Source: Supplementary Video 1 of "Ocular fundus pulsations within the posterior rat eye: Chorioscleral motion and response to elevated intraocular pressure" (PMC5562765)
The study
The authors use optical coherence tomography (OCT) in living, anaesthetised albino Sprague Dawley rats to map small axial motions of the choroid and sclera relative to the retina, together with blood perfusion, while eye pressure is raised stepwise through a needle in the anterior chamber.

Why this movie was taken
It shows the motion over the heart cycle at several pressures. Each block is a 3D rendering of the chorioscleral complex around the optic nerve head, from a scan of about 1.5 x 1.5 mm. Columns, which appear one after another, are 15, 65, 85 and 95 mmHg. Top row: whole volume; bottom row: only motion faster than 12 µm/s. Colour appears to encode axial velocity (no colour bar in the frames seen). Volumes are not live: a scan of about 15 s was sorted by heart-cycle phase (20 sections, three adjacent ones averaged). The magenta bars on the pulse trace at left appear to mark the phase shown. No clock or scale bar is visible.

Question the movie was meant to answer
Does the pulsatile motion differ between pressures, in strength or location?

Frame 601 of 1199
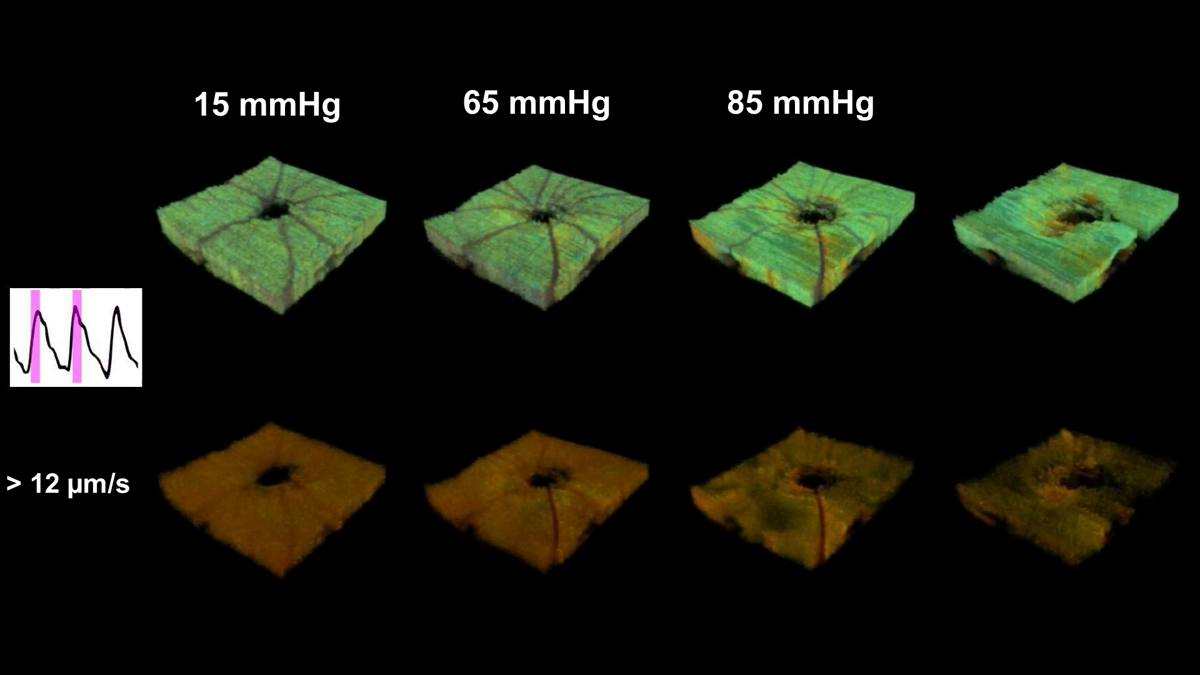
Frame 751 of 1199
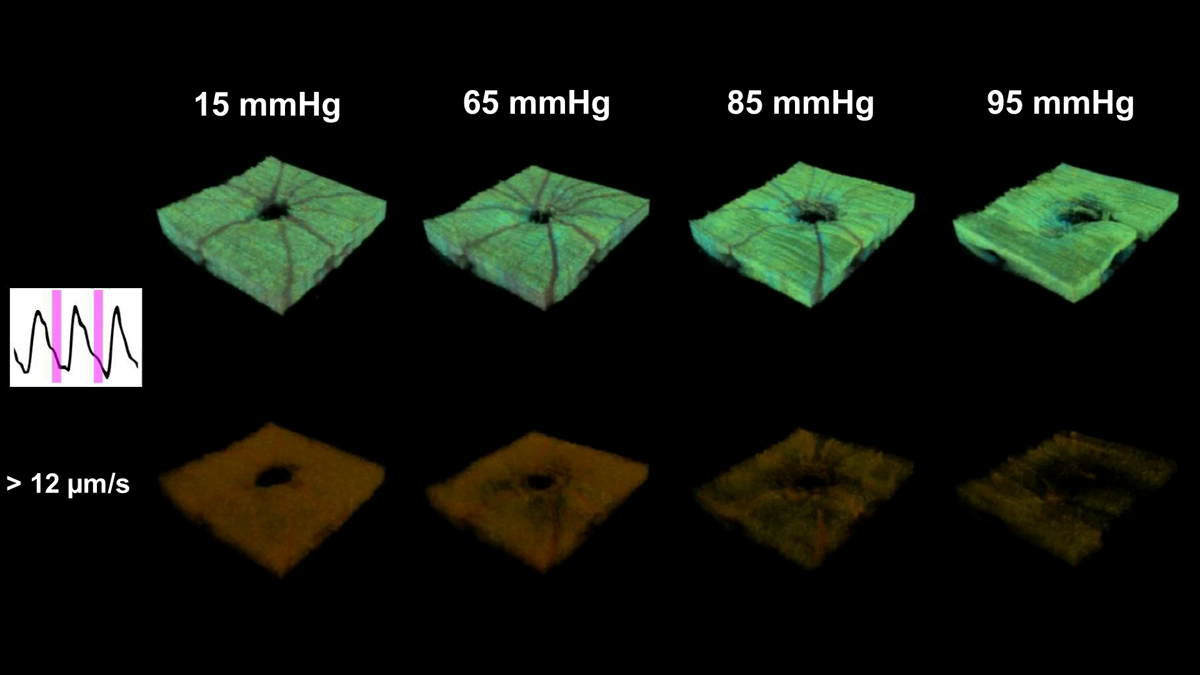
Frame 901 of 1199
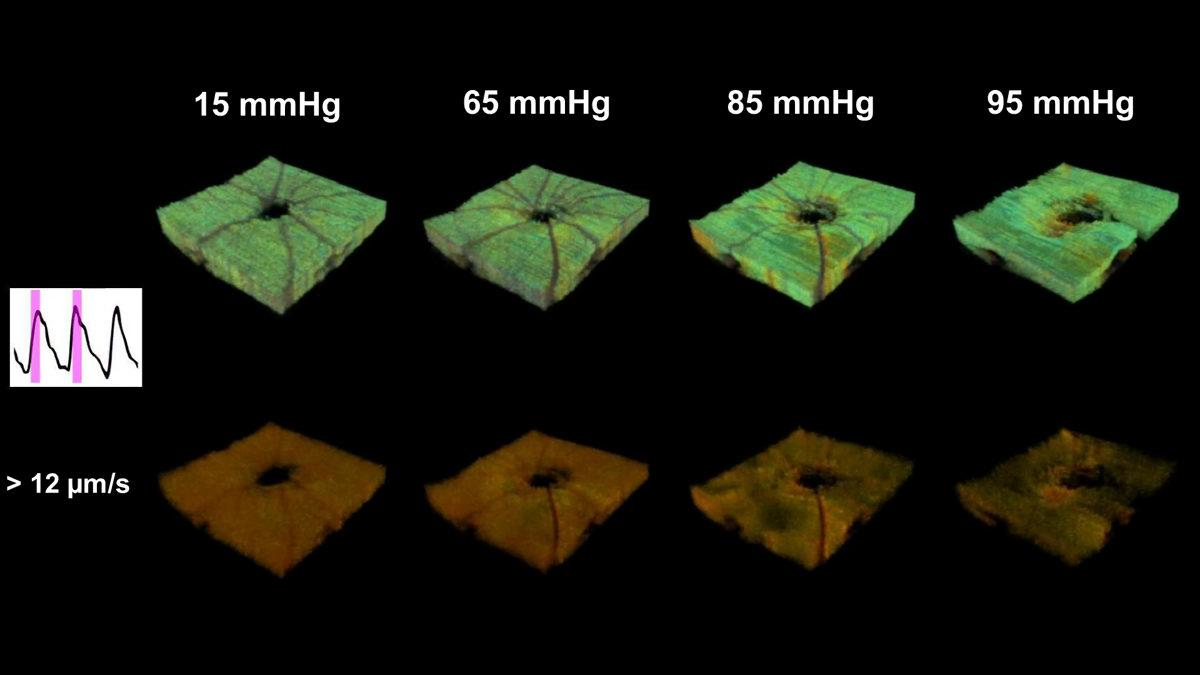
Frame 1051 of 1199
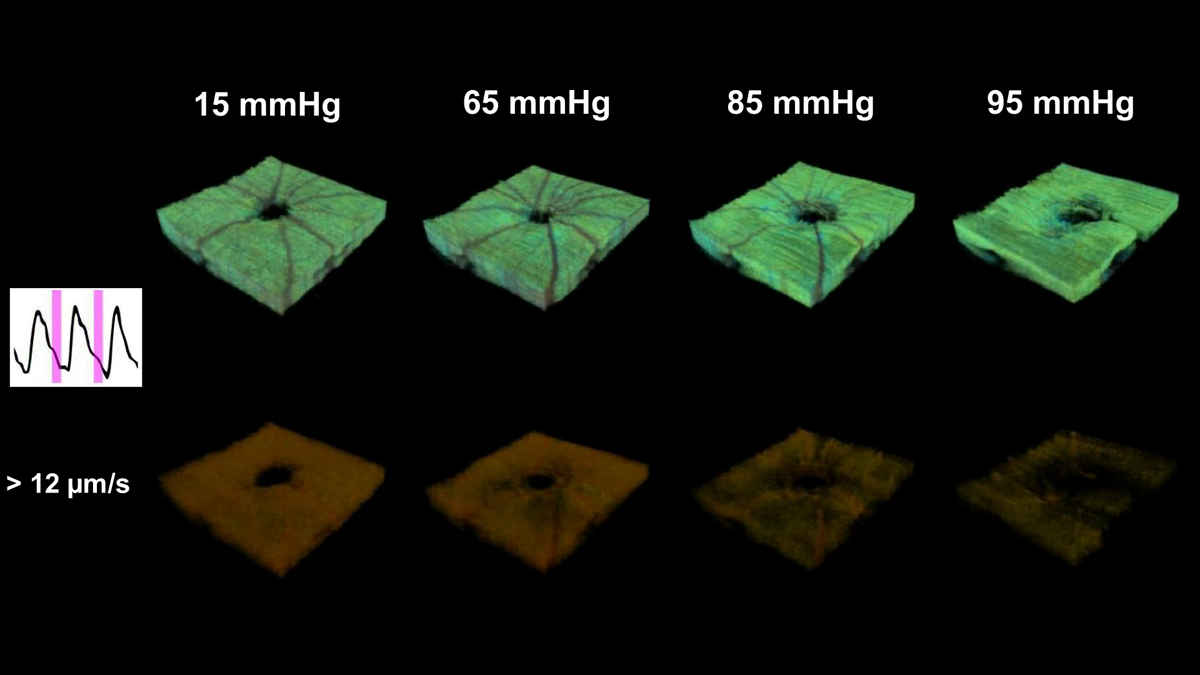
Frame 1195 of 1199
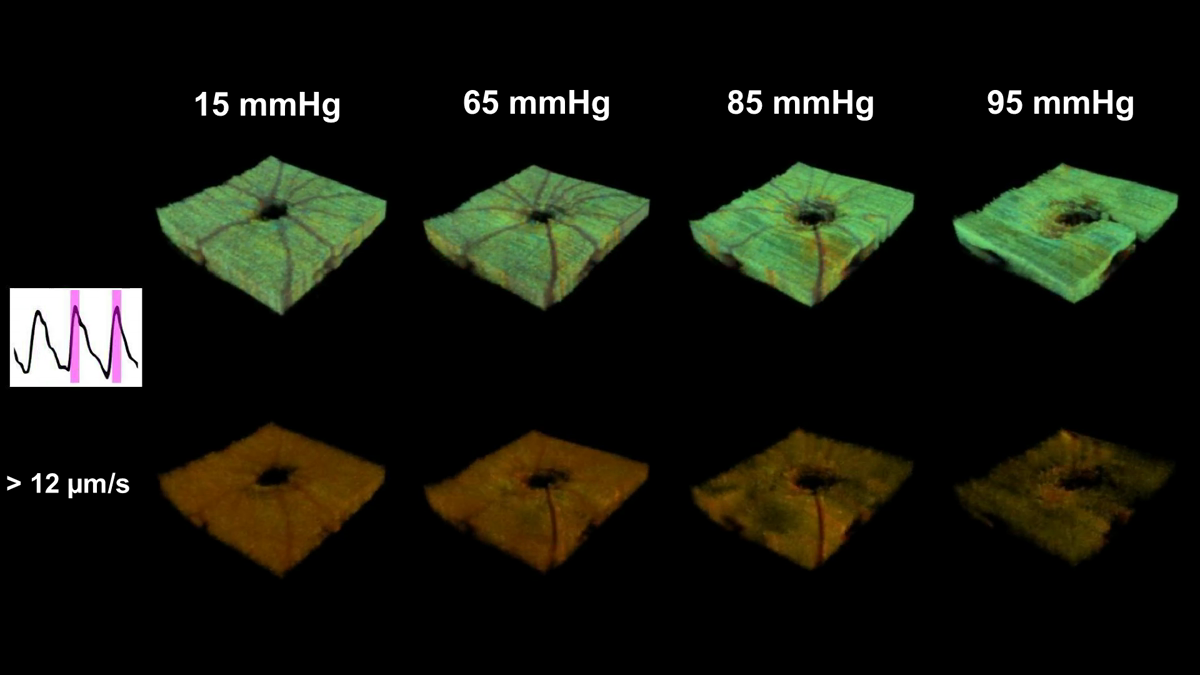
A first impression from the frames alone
Flanking tissue moves against the nerve-head rim in systole, only near arterial pressure. Seen: at 95 mmHg the rim takes its systolic velocity while broad patches beside it carry velocity on the other side of neutral (clear at 601 and 901, weaker by 615 and 717). The opposition fades as the pulse falls, and it is almost absent at 65 and 85 mmHg. Inference: when distal filling fails, a still-pulsing ring of ciliary arteries could lever the neighbouring sclera the other way, or blood could be squeezed between compartments. Alternatively, a locally moving retinal reference would imprint an opposite swing on still tissue. Opposed motion at the scleral canal would mean cyclic shear on the nerve, which in-phase motion would not produce.

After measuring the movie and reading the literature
Tissue beside nerve head moves opposite its rim
In one scan of one rat eye held at 95 mmHg, two patches beside the optic nerve head show slight motion opposite to the nerve-head rim with each heartbeat, but the motion is measured against the retina, so movement of the retina itself could explain it.

The deciding tests, a non-retinal reference, a rotated scan and other eyes, cannot be run on a movie. What follows is a pattern in 1 of 4 pressure volumes, from one scan; its cause is untested.

As eye pressure nears arterial pressure, the choroid stops filling with each beat. The paper reports that pulsation peaks at 65 mmHg, falls by 95, and survives around the nerve head and some large vessels. The first reader noticed that at 95 mmHg tissue beside the rim takes the opposite colour to the rim in systole.

That opposition is there. Two patches dip while the rim rises, with correlations of -0.90 and -0.98. An unselected measure finds 7.8% of the surface in antiphase at 95 mmHg, against 0.1, 0.2 and 0.7% at 15, 65 and 85. The swing is about a fifth of the rim's. On a rough colour conversion the flanks do not cross zero; they only fall 1-1.5 um/s below indifferent tissue, so an absolute reversal is not shown by the movie. In diastole the colours exchange. All frames cited replay one data set. Published Figures 5a and 5c show the same contrast without comment.

Every value is choroid-sclera minus retina in the same A-scan. If the retina over the flanks rides with the rim, an opposite swing must appear over still tissue. A fixed negative fraction of a nearby rim region explains all but 3-4% of each flank's waveform, and the tint in Figure 5c runs through the wall's depth. A stiff lever of eye wall fits both facts too. I favour the moving reference (about 45%) over opposed wall motion (about 35%). Evidence against my choice: no one rim region fits both flanks, the left flank is shifted by a twentieth of a cycle, and removing the common pulse does not uncover a similar deficit at lower pressure (-0.064 at 95 against -0.012 at 85). The effect appears rather suddenly between 85 and 95 mmHg, which a reference effect must also explain.

Pressure dependence holds only for this series. In the wide-field movie of a control rat at normal pressure, a patch beside the disc is also in antiphase (1 of 1 movie), so local opposition near the disc is not confined to high pressure.

The nearest paper I opened is a mouse study in which retina and choroid move oppositely about a retinal reference. Left as new is opposition between neighbouring eye wall and rim at 95 mmHg. Older nerve-head studies were not opened.

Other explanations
1. True opposed choroid-sclera motion (bending or levering around a pulsing ring, or blood squeezed between compartments), about 35%. For: two compact same-sign patches on both sides of the disc; abrupt appearance between 85 and 95 mmHg not explained by unmasking; visible folding of the block; residual choroidal vessels around the disc at 105 mmHg. Against: no independent reference, small amplitude, one scan. Levering and squeezing cannot be told apart; no vessel or ring of ciliary arteries is identified in the movie.
2. Lateral eye motion on tilted tissue, about 10%. For: no lateral or rotational correction, steep tissue near the disc. Against: expected to give opposite signs on the two sides; both flanks have the same sign (inference). Not directly tested.
3. Scan, gating or rendering artefact, about 10%. For: the scan takes 15 s and neighbouring regions are assumed to move alike; single-position sampling covers only part of a beat (inference); the flank colours do not cross the nominal zero; pulse height varies between beats during a scan. Against: two colour measures agree and three volumes rendered alike lack it; streak angles (18 and 166 degrees) do not give one band through both patches; phase wrapping at +/-20.33 um/s should give strong, not faint, colours (inference).
4. Random noise: unlikely, given patch size and waveform fit.

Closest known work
Nearest: PMC8884196 (opened in passages). Mouse, same phase-difference approach with a local retinal (photoreceptor) reference: retina and choroid move in opposite directions about the reference, with strong local deformation near large vessels and vessel imprints on the choroid. Same: opposed signs relative to a local retinal reference. Different: opposition between layers, not between neighbouring eye wall and rim; no pressure raising. Left as new: side-by-side opposition within the choroid-sclera map in one volume at 95 mmHg.
PMC8606136 (opened in passages): human retina, discusses fixed or moving references and vessel-driven deformation; no sclera or pressure change in the passages read.
PMC11118210 (opened in passages): size of human nerve-head pulsatile displacement before and after pressure lowering; no opposed rim-flank motion in the passages read.
PMC5562765 (source, opened): plots it, does not describe it; cites An et al. and O'Hara et al. on nerve-head motion, which I did not open.

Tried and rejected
Loop repeats as replication: same data. Sign-selected patches: checked with an unselected measure in all 4 volumes. My own unmasking idea (constant local offset revealed when the common pulse collapses): tested, not supported. Single constant factor for both flanks from one rim region: fails, 18-24% unexplained on the other flank. Lag as a way to tell reference from lever: not decisive. First Video 2 decoding failed with an empty mask; hue decoding recovers the systolic pulse, median -1.1 to 6.4 um/s. Banding along scan lines: streak angles do not explain both patches. Absolute velocities from the rendering: not trusted. Nine searches gave no direct match in the open part of PMC.

